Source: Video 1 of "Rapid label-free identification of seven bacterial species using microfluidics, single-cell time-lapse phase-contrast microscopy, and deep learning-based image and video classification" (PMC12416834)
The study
The authors load bacteria of seven species into a microfluidic "mother machine", whose narrow traps (about 1.5 µm wide) each hold a single column of cells, film them by phase contrast for about an hour, and train neural networks to name the species in each trap.

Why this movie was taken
It illustrates the image-resolution tests. It shows one trap with Pseudomonas aeruginosa (the lab strain listed is DA6215; cultures were grown in Mueller-Hinton medium), cropped from a 100× phase-contrast time-lapse. The same trap is repeated in 28 side-by-side strips, Lánczos-downsampled from left to right; the yellow number above each strip is its width in pixels (52 to 3). All strips show the same moment. There is no fluorescence: the colours are the Viridis map applied to grey-scale phase-contrast intensity. A physical stop protrudes from the wall at the top of the trap. Frames are 2 min apart (35 frames, about 68 min). No clock or scale bar.

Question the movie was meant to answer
What do the cells in the trap do over time, and how much of it can still be seen at each resolution?

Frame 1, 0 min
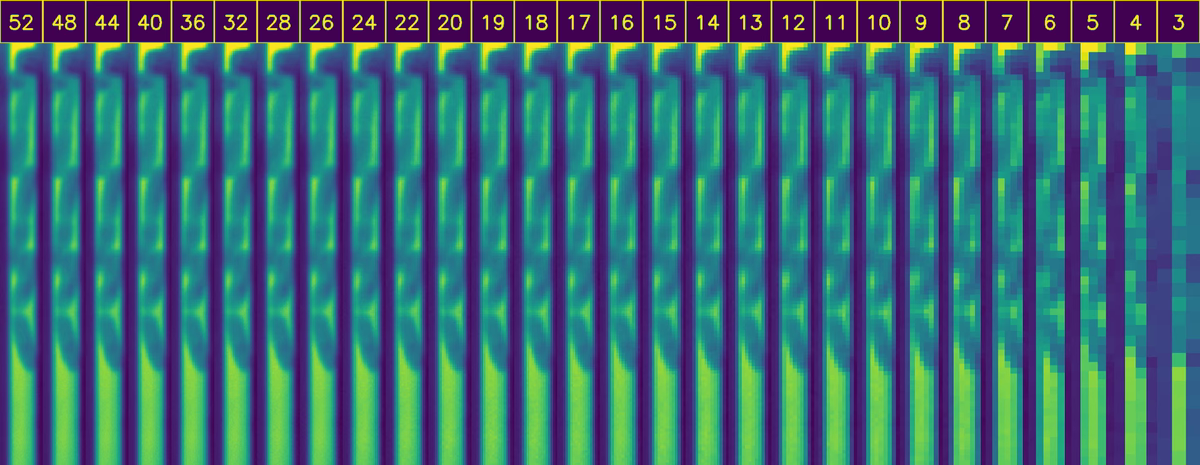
The system is a short column of *Pseudomonas aeruginosa*, a rod-shaped Gram-negative bacterium, held in a trap that feeds it medium. The physical stop retains the cells at one end, and the opposite side is free. Each rod normally elongates by inserting new wall along its sides, then builds a septum at midcell and splits into two. Because the column cannot pass the stop, growth should push cells toward the free side. The movie will test whether this happens, and how much of it survives as pixels are removed.

At the start, the column is packed against the stop and fills roughly three-quarters of the visible trap, with only medium beyond it. Cytoplasm is denser than medium, so the cells appear darker in phase contrast. The rods are narrower than the trap and lie obliquely, leaving wedges of medium alternately along either wall. I count about four cells, though overlapping poles make this uncertain. The two rods nearest the stop each carry a faint bright break near midlength, possibly an early septum. Near the free end, a bright notch with a faint line crossing the column marks either a contact between two cells or a nearly finished division; one frame cannot separate these. The outermost cell ends in a slanted, rounded pole. Cell boundaries remain readable down to about 10 pixels wide; at 3–4, little more than occupied versus empty trap survives.

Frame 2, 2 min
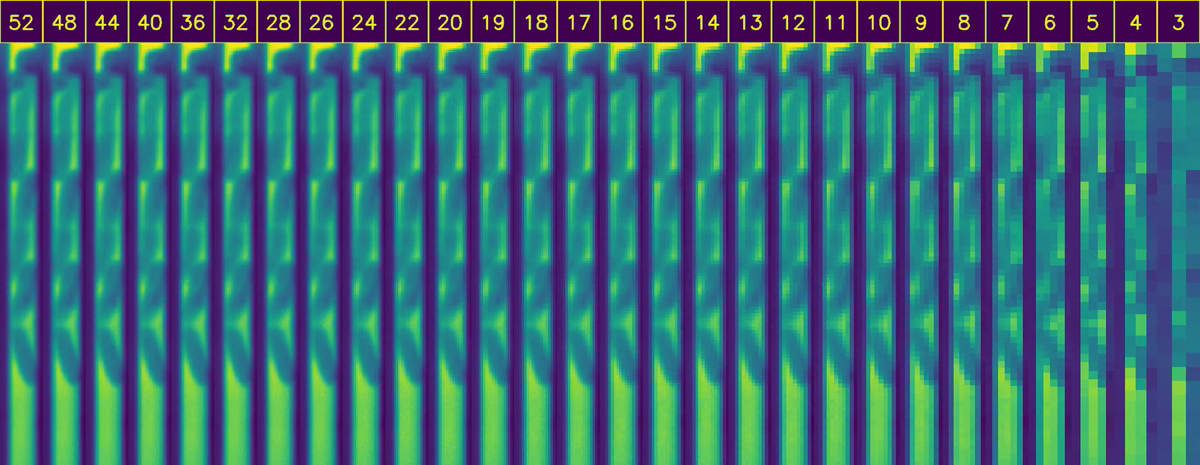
The column is growing, and because the stop blocks one end, the new length goes toward the free side. The outermost pole has advanced by roughly 5% of the column's length in 2 min. The cell boundary nearest the stop moved only slightly, and boundaries farther out moved progressively more. That gradient is what several rods all elongating would give, each pushing the cells beyond it; simple sliding would move every boundary equally. If this rate held, length would double in about 30 min, plausible for well-fed *P. aeruginosa*, though one interval is a rough basis.

At the notch near the free end, the wedge of medium has widened and the bright line across the column is broader. The poles there are probably rounding and parting after a recent division, which favours two cells, although a tilt of the outermost cell could also open the wedge. The advance of the free end remains detectable even at 3–4 pixels, but the notch's shape does not.

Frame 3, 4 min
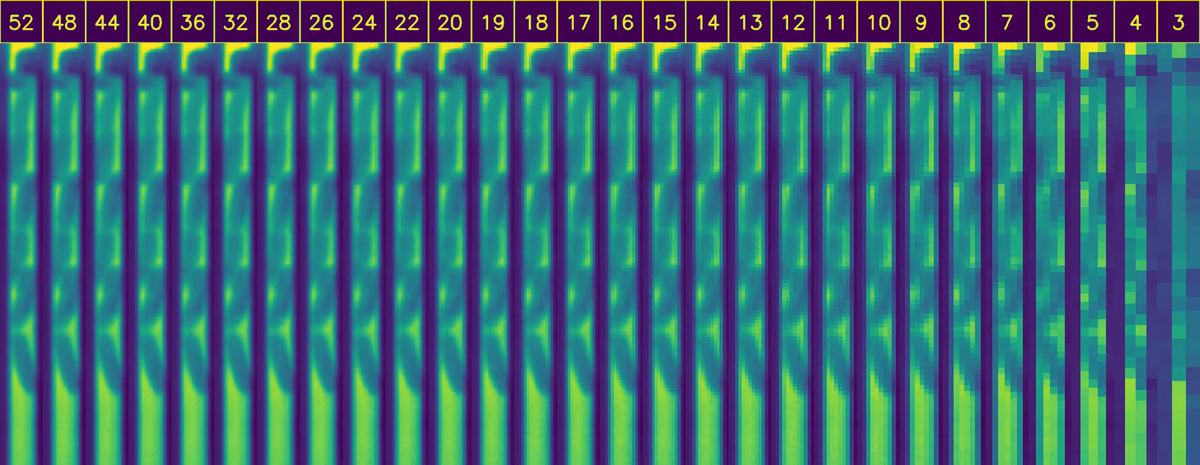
The column keeps elongating toward its free side, and the growth is spread along it. The boundary nearest the stop has shifted least, those in the middle up to about twice as far, and the outermost pole farthest. The outermost cell contributes its own length: its free pole moved more than the notch behind it, so it lengthened by roughly 3%. This again fits several rods each adding wall and pushing those beyond.

The whole column gained only about 3%, less than in the first interval. The 30 min doubling time I suggested therefore looks optimistic; the two intervals together give nearer 35, with considerable measurement error.

At the notch, the wedge persists and the bright line now reaches more clearly across to the opposite wall. This strengthens the case for two separate cells with rounded poles rather than a tilt alone. I see no new division elsewhere. The advancing front still registers at 3–4 pixels, where the notch is no more than a brighter block.

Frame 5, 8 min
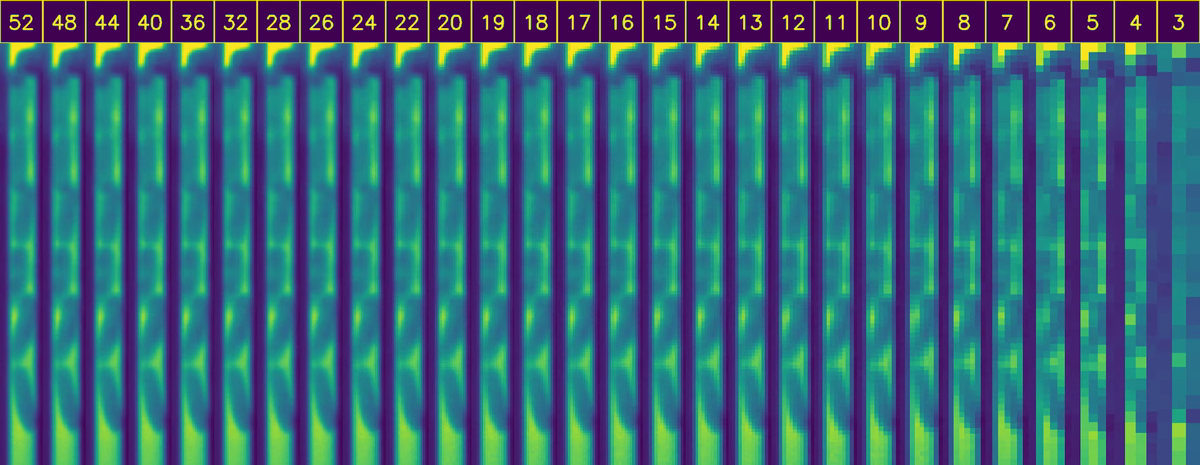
A rod in the middle of the column is probably completing division. At 4 min only a faint line crossed it between the wedges of medium; by 8 min that line is brighter and spans the cell, as expected when a septum splits and light passes between two new poles. I see no deep constriction, so the daughters may still be joined.

The column lengthened by roughly 12%, but unevenly: the contacts near the stop hardly moved up to 6 min, then everything surged. Displacement generally increased toward the free side, so growth and shape change were spread along the column. The outermost cell lengthened by only about 3–6% in each interval and was mostly pushed. Steady wall growth alone would not surge like this, and a longer gap between frames would have lengthened that cell far more. Rods therefore probably slid past or straightened against their neighbours: wedges beside the inner cells faded, the one next to the stop closed, and the overlap at the first contact shrank. Averaged over 8 min, doubling is again near 30 min.

The new line still leaves brighter blocks at 4–5 pixels; at 3, only the advancing front is clear.

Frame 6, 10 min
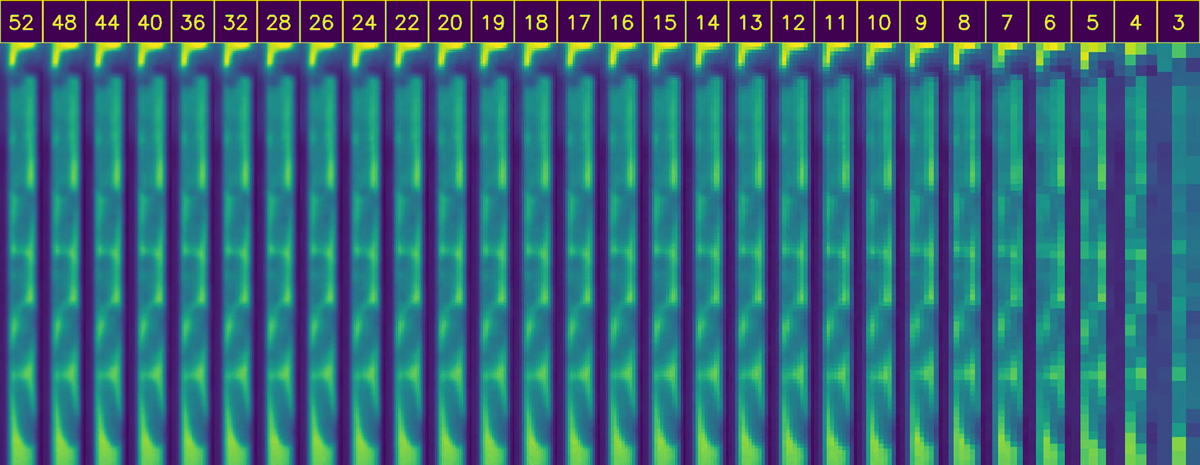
The column is now growing steadily and fairly evenly along its length. Each boundary moved toward the free side roughly in proportion to its distance from the stop, by about 4%: the innermost shifted least, the middle line about one and a half times as far, and the notch nearly three times as far. This is what wall insertion in all the rods at similar rates would produce, and it implies doubling in roughly 35 min. Because the surge before 8 min did not continue, it was probably sliding rather than faster growth.

The line across the middle rod persists and moves with the cells, with medium visible at both ends. That supports a septum or two new poles, but I see no deeper constriction, so separation remains unproven. The wedge beside the next cell has dimmed, probably because the rod is pressing closer to that wall.

The outermost pole is nearing the edge of view. At 3 pixels its advance still shows, and the line appears only as one brighter block.

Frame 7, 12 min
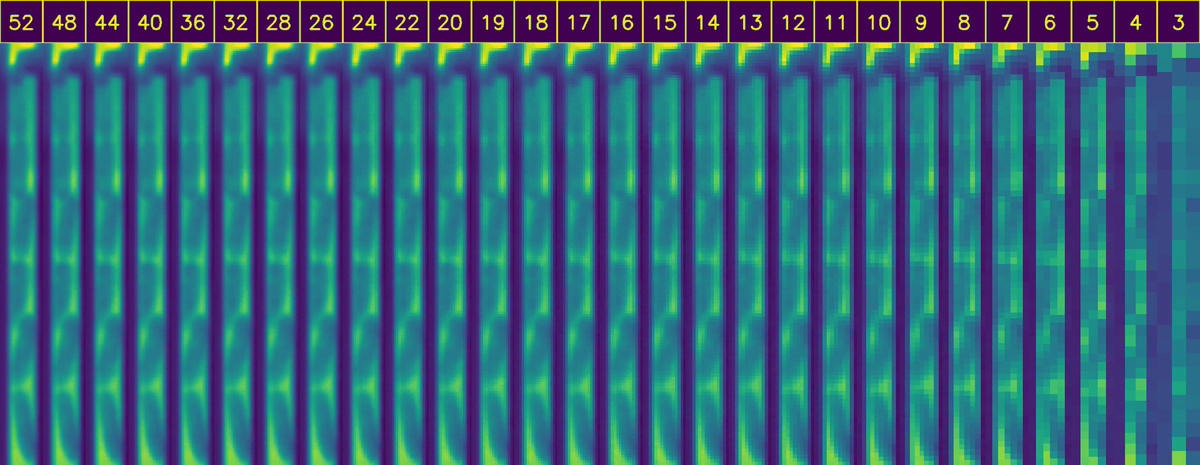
The column gained another 4% or so in length up to the notch, keeping the doubling estimate near 35 min, and the gain was again even. Each boundary advanced by about 4% of its own distance from the stop: the nearest moved least, the middle line nearly twice as far, the slanted boundary beyond it about two and a half times as far, and the notch about three times as far. All four rods are therefore probably still inserting wall at similar rates, with small tilts able to hide or exaggerate growth over 2 min.

The middle line now looks broader and crosses the whole column, with medium at both ends. This is consistent with new poles beginning to round, though the daughters could still be joined. A very faint line also crosses the long innermost segment. It has stayed near that rod's midlength since the first frame and is carried outward as the rod elongates, so it is more likely an early septum than a sliding contact between two cells.

The outermost pole is partly leaving view, so total length will soon be unmeasurable. At 3 pixels, none of these internal boundaries can be followed reliably.

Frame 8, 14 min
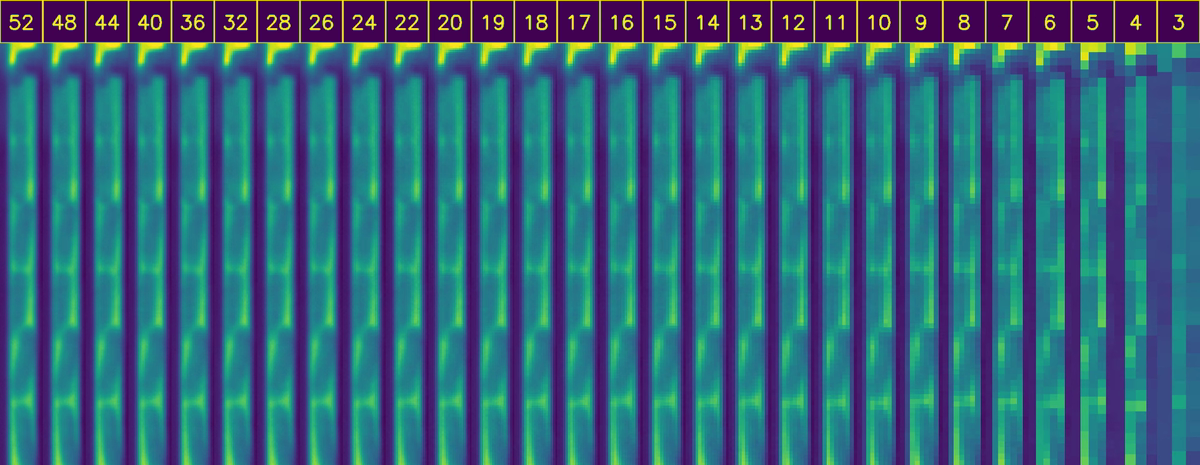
The column is still elongating along its whole length, as expected if every rod keeps inserting wall. Up to the notch it gained about 5%, with each boundary moving toward the free side in proportion to its distance from the stop. The long segment nearest the stop contributed the most, and each of the next three added a smaller, similar amount. This puts doubling nearer 30 min again, so 30–35 min is the sensible range.

At the notch, the wedge on one wall has shrunk while medium now shows at both ends of a more even cross-line. The two poles probably now face each other squarely because the outermost rod has straightened, which further supports two separate cells. The middle line persists without deeper constriction, so its daughters may still be joined. The faint line near the midlength of the innermost segment also persists, but has not strengthened into clear division.

The outermost pole has now essentially left view. The notch line registers even at 4 pixels, whereas the middle line is barely distinguishable there.

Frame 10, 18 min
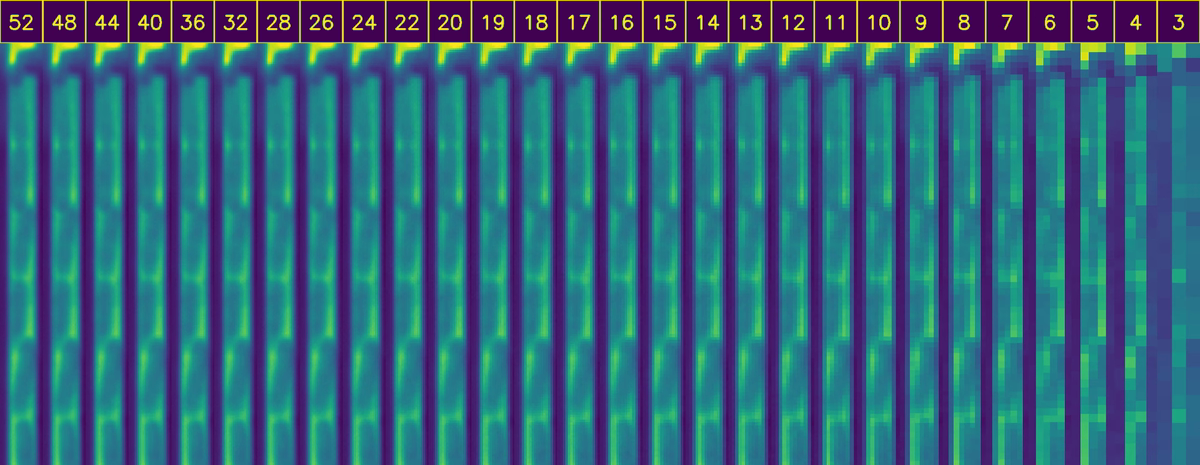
The column is still elongating, but more slowly and unevenly: the length up to the notch rose about 4–5% over 4 min, most of it after 16 min. Displacement still increases outward from the stop, so growth remains distributed along the column. The half of the innermost rod next to the stop gained proportionally most, about 6%, and its midline advanced steadily while the contacts beyond nearly paused. A brief slowdown followed by catch-up therefore probably reflects rods sticking, slipping or tilting in the trap rather than changing wall synthesis. My 30–35 min doubling range now looks optimistic; since 8 min the average is nearer 40.

The innermost rod may be preparing to divide. The line near its midlength is slightly clearer and now has a bright spot at each wall, as a shallow constriction would give, but it is not yet a division. The middle line remains a narrow, complete crossing without deeper constriction.

At 3 pixels, an isolated brighter block appears at the notch at 16 min and at the middle line at 18 min, so neither boundary can be tracked reliably.

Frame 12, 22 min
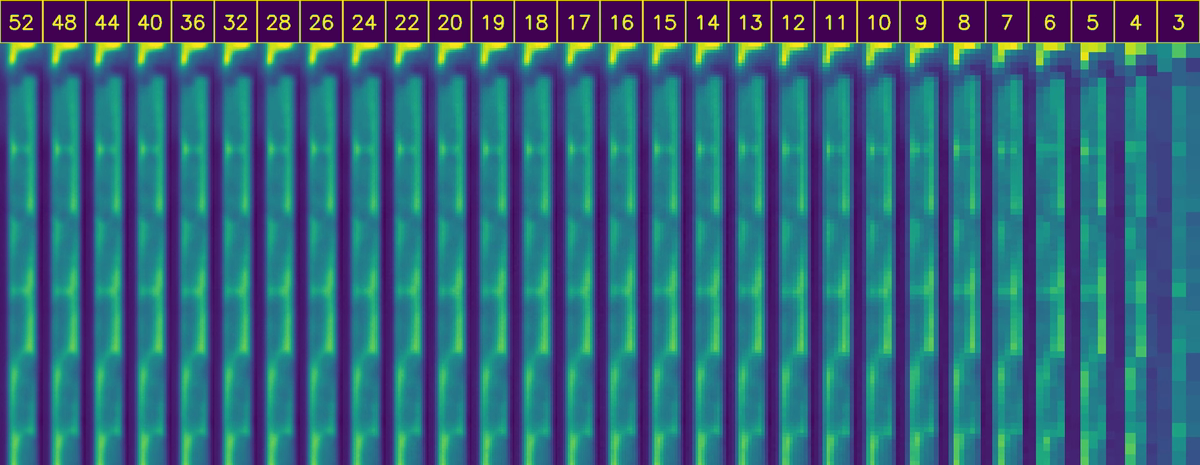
The innermost rod is probably moving further into division. The line near its midlength is brighter at both walls and now reads as a fuller crossing, splitting the rod into nearly equal halves, as an ingrowing septum with a shallow constriction would. Medium does not separate the halves, so they are probably still joined.

The column keeps pushing outward, but growth is concentrated near the stop: both halves of this rod and the next segment each lengthened by roughly 6–7% in 4 min, against about 3% beyond the middle line and almost nothing just inside the notch. The column up to the notch gained only about 5%, an apparent doubling time of 50–60 min, slower than I estimated. At the notch, the cross-line has faded and a wedge reopened along one wall, so the poles are probably slipping past each other, hiding some growth.

The strengthened line in the innermost rod leaves a bright pixel at 5 pixels wide, but is lost at 3.

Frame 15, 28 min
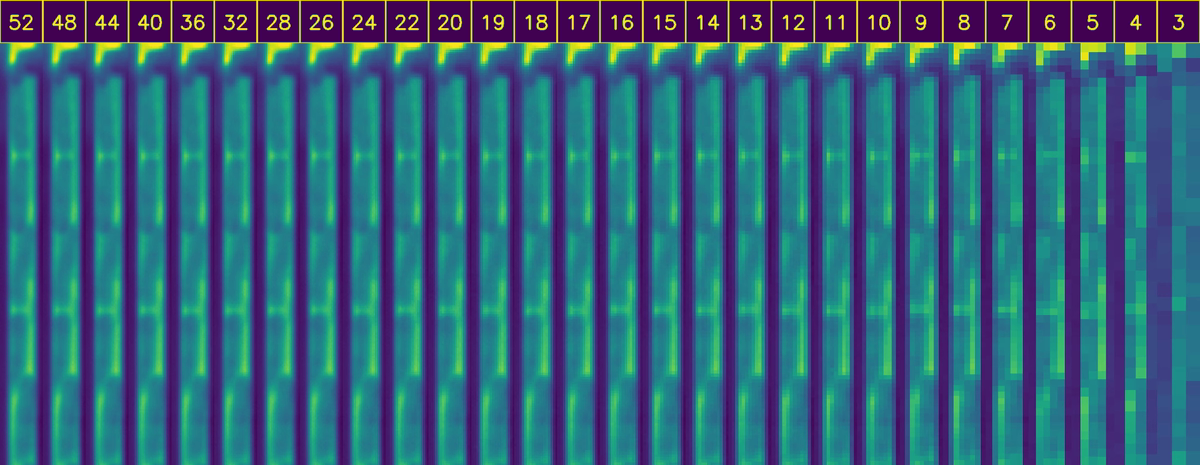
Two rods in the column are moving further through division while growth carries their neighbours out of the trap. The line across the middle rod brightens and sharpens steadily, with lighter flares at both walls, as expected if the septum is splitting and the new poles are rounding. The innermost rod's line also strengthens into a fuller crossing, lagging behind it. Neither shows a clear gap of medium, so both pairs may still be attached. These square lines probably separate sisters, while the slanted contacts between pairs are older poles sliding past each other.

Displacement still increases away from the stop, with a brief slowing between 24 and 26 min. Up to the slanted contact beyond the middle line, length rose about 8% in 6 min, a doubling time near 50–55 min. That supports the slower estimate at 22 min rather than my early 30–35. The old notch has been pushed out of view.

The innermost line now leaves a distinct block even at 4 pixels, but not reliably at 3.

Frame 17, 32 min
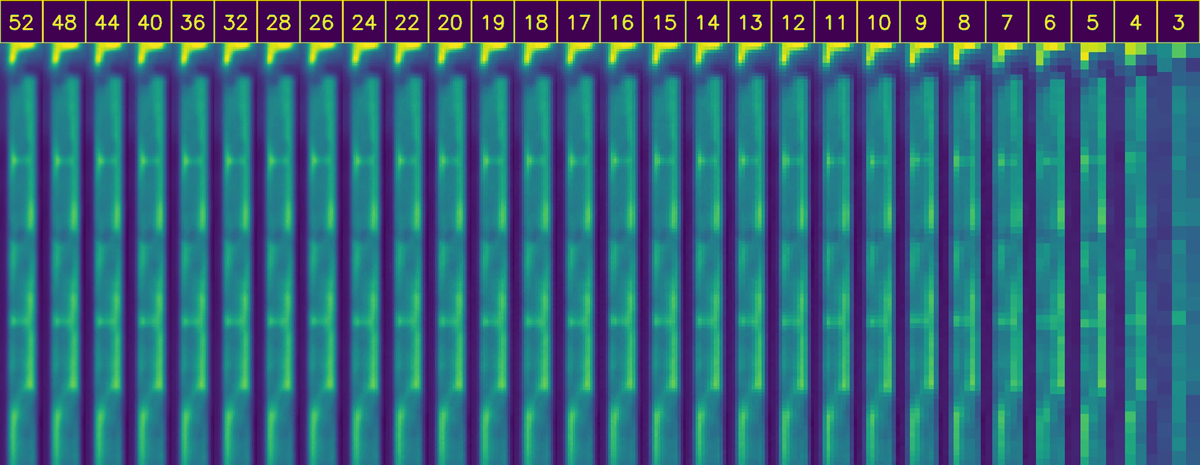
The column continues to elongate at a steady pace, with no new division. Up to the slanted contact beyond the middle line it gained about 4–5% in 4 min, split almost evenly between the two intervals and with displacement increasing away from the stop. That implies a doubling time of roughly 55–65 min, supporting the slower recent estimate. All four segments up to that contact probably still insert wall, pushing the partly visible outer cell farther out of view.

Both square lines persist while moving with their cells, but neither clearly brightens further or opens into a gap of medium. The middle septum may already be complete, with the sisters held pole to pole by the narrow trap; without a membrane marker, attachment cannot be tested. At the contact between the two pairs, a dark patch becomes clearer beside one wall, probably where older poles overlap or press together.

At 3 pixels, the middle line drops out at 30 min and returns at 32, reflecting its position relative to the pixel grid rather than a biological change.

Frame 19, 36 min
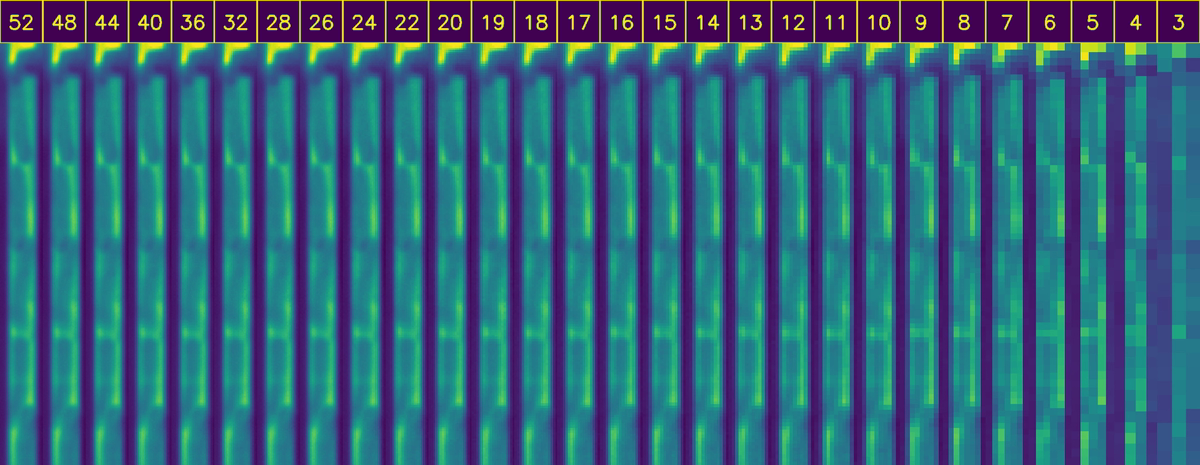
The innermost pair of sisters has probably finished dividing and is coming apart. At 32 min the line between them was square across the trap; by 34 min it had turned into a step, and at 36 min the step is clearer. Medium now fills a corner beside the inner sister at one wall, then runs along the opposite wall beside the outer sister. A shift this quick suggests that the shared septal wall has been cut, letting the new poles round and pivot under the column's push. A hinge still holding them at one side cannot be excluded. The middle pair's line formed earlier but stays square, so alignment alone does not show when sisters separate. In that pair, a faint line becomes visible near the midlength of the outer sister by 34–36 min, possibly its next septum.

Growth continues: the length up to the outer slanted contact rose about 5%, more of it before 34 min, keeping doubling near 50–60 min. The inner sister gained least, possibly because tilting hides some of its elongation.

The step's opposite-wall offset survives as blocks at 4–5 pixels, but not at 3.

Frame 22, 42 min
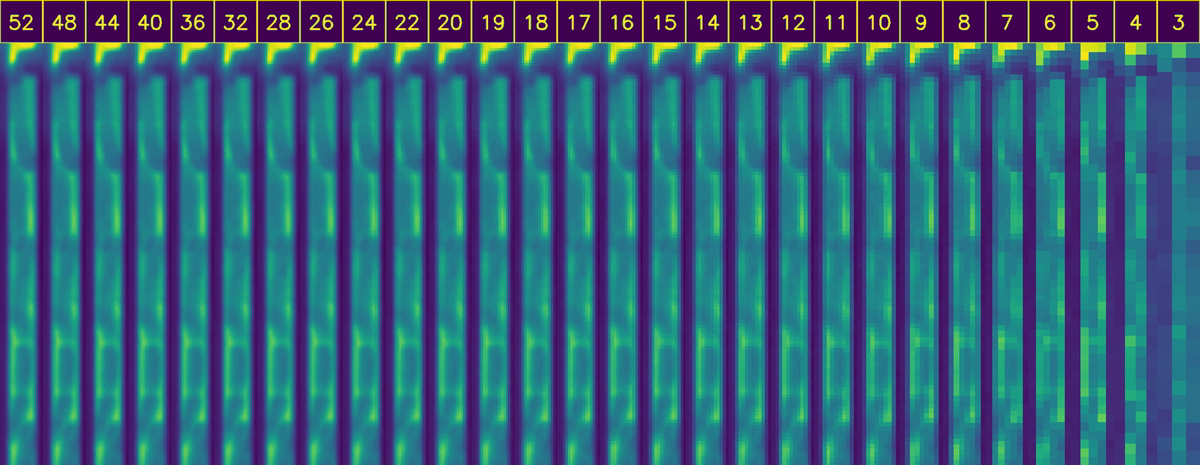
The inner sisters have parted and are sliding past each other, while the outer sister of the middle pair is probably starting its own division. The step between the inner sisters relaxed into a slanted contact by 40–42 min, and the medium at one wall dimmed as the inner sister's pole pushed alongside its neighbour. This makes a remaining hinge less likely.

As they slipped, between 36 and 38 min, the dark contact between the two pairs recoiled toward the stop by about 2% of its distance from it, and only returned to its old place by 42 min. Meanwhile the inner sister kept advancing, lengthening by about 12% in 6 min. The recoil suggests that the separated poles yielded to load from the cells beyond, and their overlap then absorbed the inner pair's growth. Length up to the outer contact rose only 4–5%, so column length now underestimates growth.

The faint line near the middle of the outer sister strengthens, especially from 40 min, with medium brightening at the wall. It appears roughly half an hour after the middle line sharpened, so my 50–60 min doubling time may be too slow. The older middle line remains square. The new line is unreadable at 3 pixels.

